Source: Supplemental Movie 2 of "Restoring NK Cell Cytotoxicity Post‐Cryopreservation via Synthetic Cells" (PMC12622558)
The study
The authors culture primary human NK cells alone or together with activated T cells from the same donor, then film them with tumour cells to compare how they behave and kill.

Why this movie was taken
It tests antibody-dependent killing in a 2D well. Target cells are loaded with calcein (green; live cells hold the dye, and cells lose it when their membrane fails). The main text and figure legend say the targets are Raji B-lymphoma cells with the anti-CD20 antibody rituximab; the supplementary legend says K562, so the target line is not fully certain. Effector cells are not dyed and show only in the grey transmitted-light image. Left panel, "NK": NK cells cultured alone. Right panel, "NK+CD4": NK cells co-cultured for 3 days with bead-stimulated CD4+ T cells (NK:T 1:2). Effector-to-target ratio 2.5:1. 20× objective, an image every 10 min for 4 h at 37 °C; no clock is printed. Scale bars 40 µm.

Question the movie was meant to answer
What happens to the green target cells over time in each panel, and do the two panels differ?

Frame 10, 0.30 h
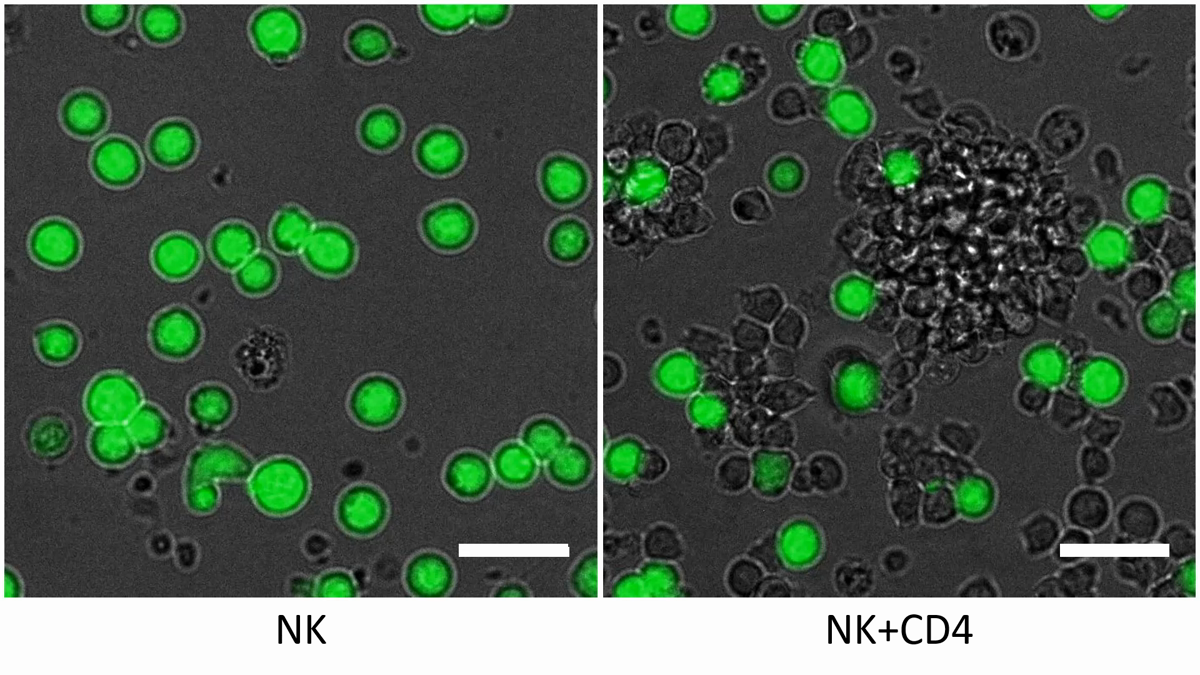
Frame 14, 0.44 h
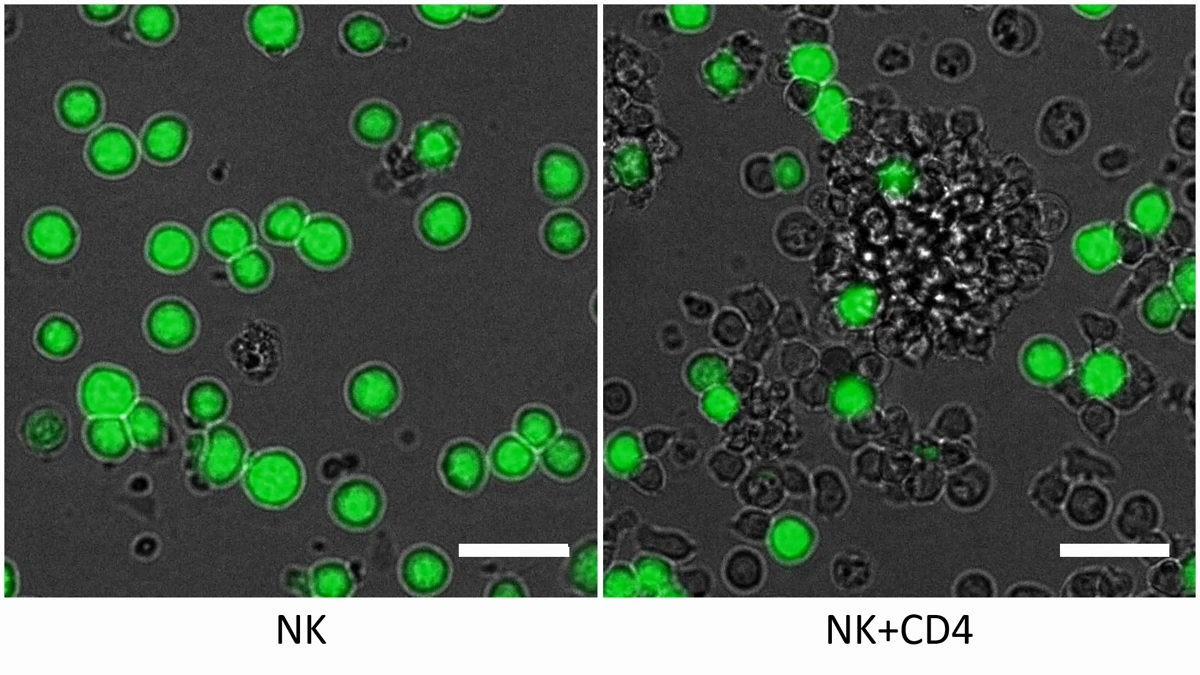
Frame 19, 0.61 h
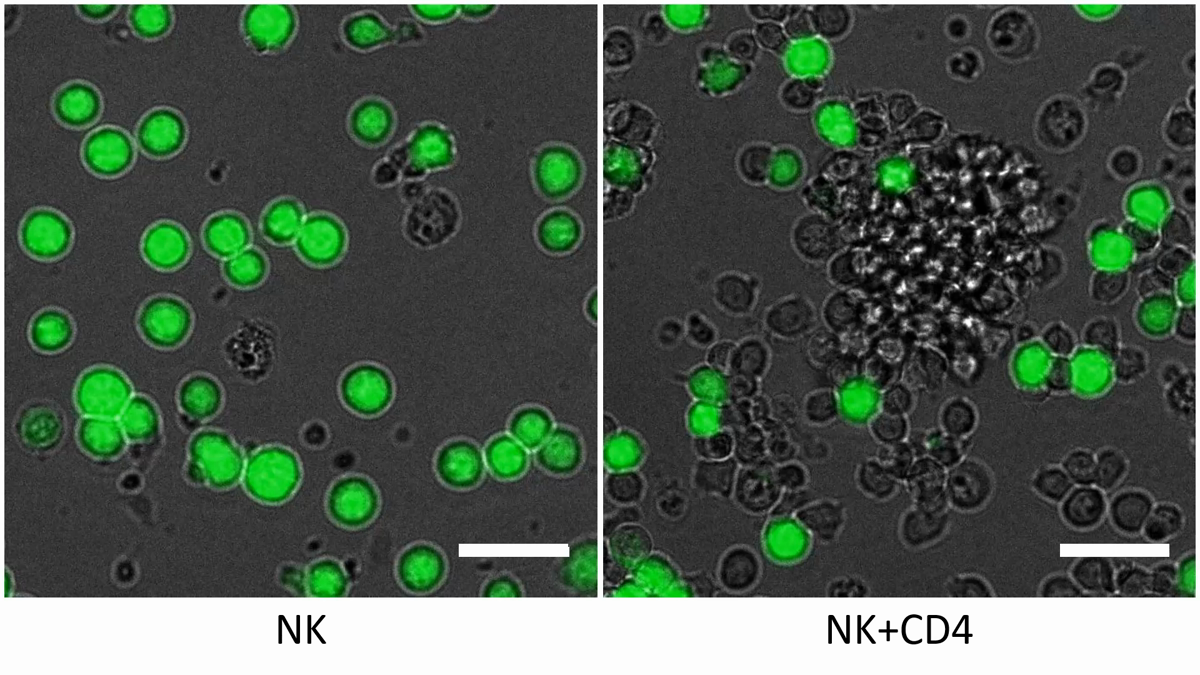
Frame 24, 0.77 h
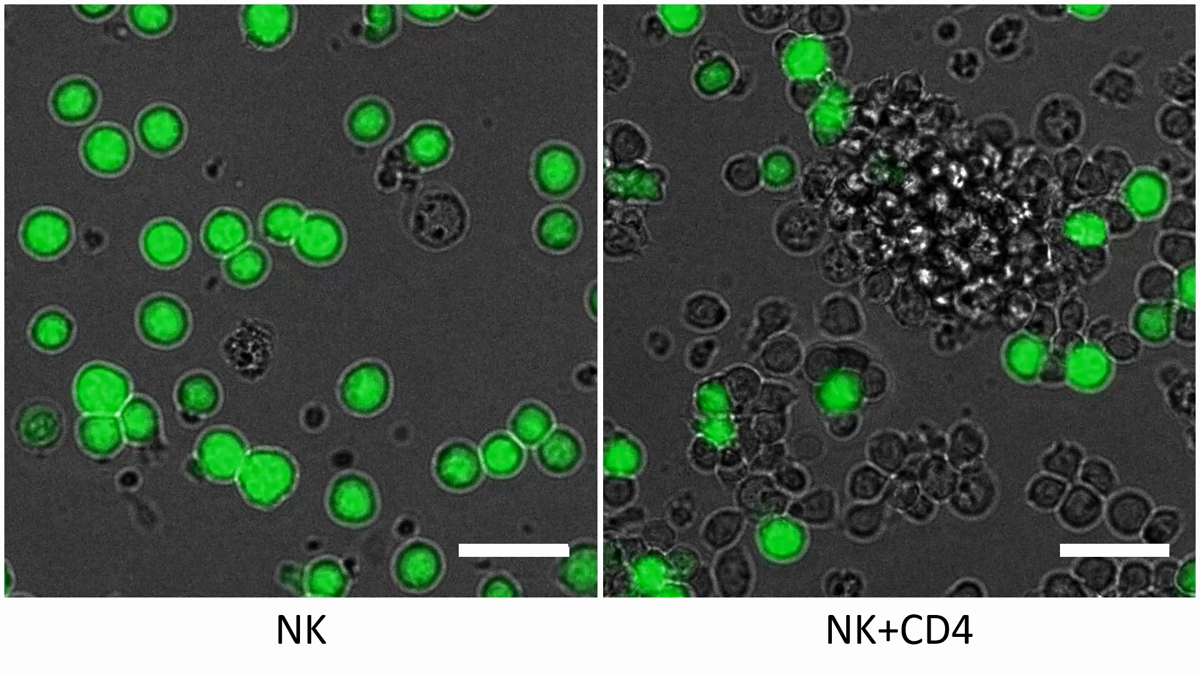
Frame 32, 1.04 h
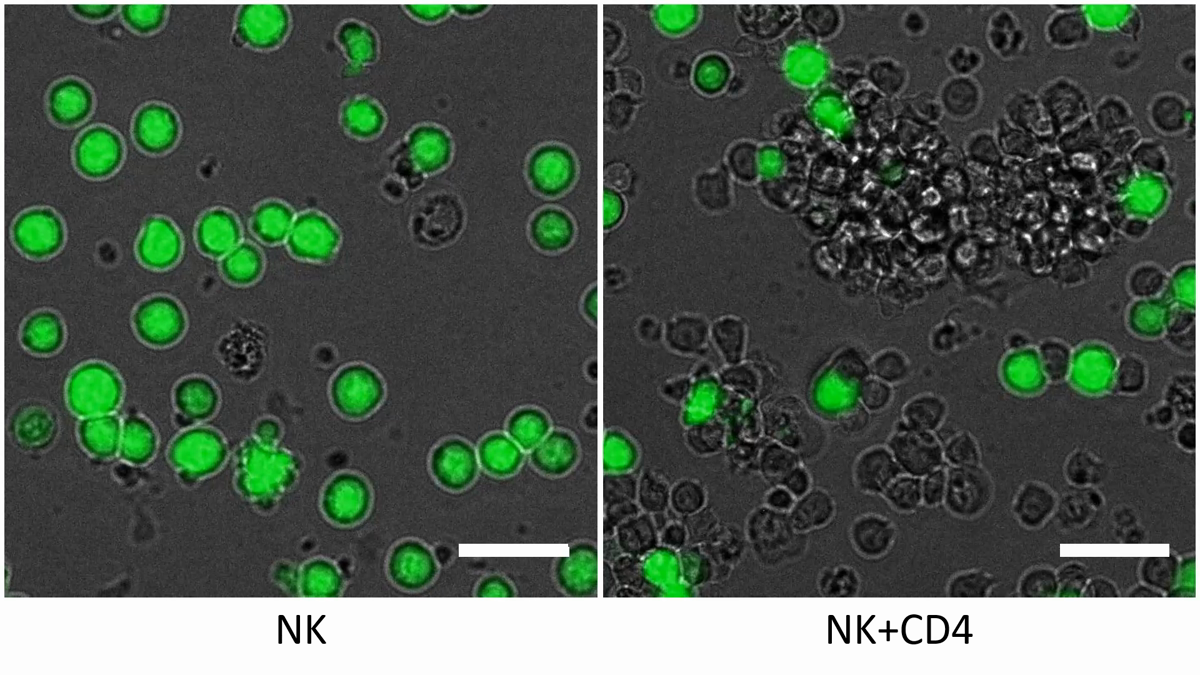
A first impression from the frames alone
The target visibly touched by small undyed cells deforms and recovers, while its neighbour with no clear effector contact blebs and ruptures. Seen: one target bends into a hook at 0.30 h, has small undyed bodies against a ragged edge at 0.44-0.67 h, then rounds up and keeps calcein to the end. Its touching neighbour is smooth until 0.77 h, blebs all over at 0.91 h and is an undyed ghost by 1.82 h. Simple contact killing predicts the opposite order. Possible explanations (inference): the contacted target repaired a sublytic hit, the effector moved underneath or between the two cells, lytic contents or death ligand reached the second target, the two targets differ in resistance, or the neighbour died spontaneously.

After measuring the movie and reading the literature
Touched tumour cell survives; its neighbour bursts
In one pair of touching tumour cells, the one visibly touched by small unstained cells bends, rounds up and keeps its dye while the other blebs for about an hour and bursts; this single case, filmed every 10 minutes with unstained killers, cannot show which cell was attacked, and an ordinary missed contact is the likeliest reading.

What cannot be tested comes first. The effectors are undyed, images are 10 min apart in one plane, and there is no target-only film. The claim rests on one pair.

The sequence itself is real. After removing held copies (25 real images) and registering drift, the left cell is a hook at 20 min, carries undyed bodies on its left edge at 30-60 min, and rounds up. The right cell blebs all over from 60 min and becomes a vacuolated ghost between 110 and 120 min, a little later than the first reader stated.

The hook cell's total calcein is flat through the deformation (305, 313, 288, 313, 312 over 0-40 min) and is 268 at 240 min. Five isolated targets lost 30-63%, but at least two others kept as much as the hook cell. So there is no excess leak; brief small pores would escape this test. The neighbour holds its dye through about 50-60 min of blebbing, then loses it in one interval. Apoptosis followed by membrane failure fits, but is inferred.

Was the neighbour untouched? I cannot tell. A dark nub sits in the notch between the cells at 40 min, and effector-sized bodies pass near but with a gap at 30-40 min. I first read the nub as a probable effector. A specificity test went against that: 16 of 148 touching pair-images have such marks, some like it in size at junctions where neither cell dies. It remains the only hit before 90 min.

Is a hook a sign of attack? Not necessarily. By eye, 2 other targets among about 23 usable tracks lobe or bleb and later round up without a clearly attached effector, though small dark bodies lie near both at times. An automated blebbing count failed its positive control and is not used.

No second touching pair with this order was found here or in Movies 1 and 3, viewed by eye. The other abrupt death in this panel has an effector against it in the first ghost image.

The paper shows this field as green stills with lysis curves (Fig. 1e), and its Supplementary Fig. 2 gives plate-reader curves only. The nearest paper opened, PMC8008054, reports anti-CD20 kills within 12 min and second kills without detachment; survival of contacted targets is also published.

I hold a missed contact beside a harmless shape change as likeliest (about 55%), with repair, spontaneous death and unequal resistance open. Spread of lytic content to an untouched neighbour is not excluded but has no direct support.

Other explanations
Probabilities are for the main cause of the opposite fates and sum to about 1 with the best explanation.
1) Hook cell repaired a sublytic hit, neighbour hit by an unseen or different contact (about 15%). For: undyed bodies touch it at 30-60 min; such repair is published. Against: no clear calcein dip (288 against 305-313 in one image, when the mask is also most distorted). Small brief pores need not leak measurable calcein, so not excluded. One source says hits on B-lymphoma cells are yes/no, but those are T-cell hits and the target line here is uncertain.
2) Neighbour died spontaneously (about 15%). For: a ghost is already present at 0 min; no contact is proven; no target-only control. Against: only 2 abrupt dye losses were noticed among about 23 usable NK-panel tracks, and the other has an effector against it.
3) Both were attacked and differ in resistance (about 8%). Untestable with undyed effectors.
4) Lytic content or death ligand spread from an effector on the first cell to the second (about 5%). For: the cells touch. Against: the visible effectors sit on the first cell's far side.
5) Imaging artefact (about 2%). Held frames and drift shift the times, but the order survives registration and intensity integration.

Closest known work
PMC8008054 (opened, passages), nearest: live imaging of NK cells with anti-CD20-coated 221 and Daudi targets; kills from within 12 min to almost 3 h, and occasional kill of a second target without detaching from the first. Same: ADCC by primary NK cells followed per target. Differs: dyed NK cells; no 'touched cell spared, touching neighbour dies' pair in the passages read. What is left as new is only that one uncontrolled pair.
PMC8410835 (opened, passages): reversible sublethal perforin damage by T cells in solid-tumour targets (nuclear leakage recovery median 49 min); calls lethal hits on B-lymphoma cells binary. Differs: T cells, reporters.
PMC8984481 (opened, passages): review; contacted targets often survive through repair or resistance.
PMC1828617 (opened, passages): serial contacts and kills by NK cells, unequal activity.
PMC4820656 (opened, passages): NK cells with K562 or HEK293T in microwells; non-killing NK cells are common and some target death is background.
PMC5347013 (search result only): 'bystander' means non-target cells that speed NK search.

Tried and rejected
1) Nub as proof of an effector on the neighbour: weakened by the specificity test (16 hits in 148 touching pair-images, similar marks at junctions without death). The fainter 30 min nub was not picked up by the detector.
2) Outline-roughness count of blebbing targets: rejected, because it failed its positive control; it scored the plainly blebbing neighbour at 60 min (0.026) below the smoother 50 min image (0.045). Statements on blebbing in other cells are therefore by eye only, including the many blebbing Movie 1 targets in the first image that are smooth by 10-20 min.
3) Dark-pixel ring score: rejected; blebs, debris and the ghost also count as dark.
4) Automated tracks: unreliable for touching cells; one track is an edge-padding artefact.
5) My earlier wording that the hook cell lost dye slowest: withdrawn, other targets keep as much.
6) Second cases: the (430,190)/(440,262) targets in Movie 2 do not touch and an effector lies against the ghost at 40 min; in Movie 1 the dim member of a pair was fading before an effector reached it.
Movies 4 and 6 not opened; Movie 5 decoded, not examined.

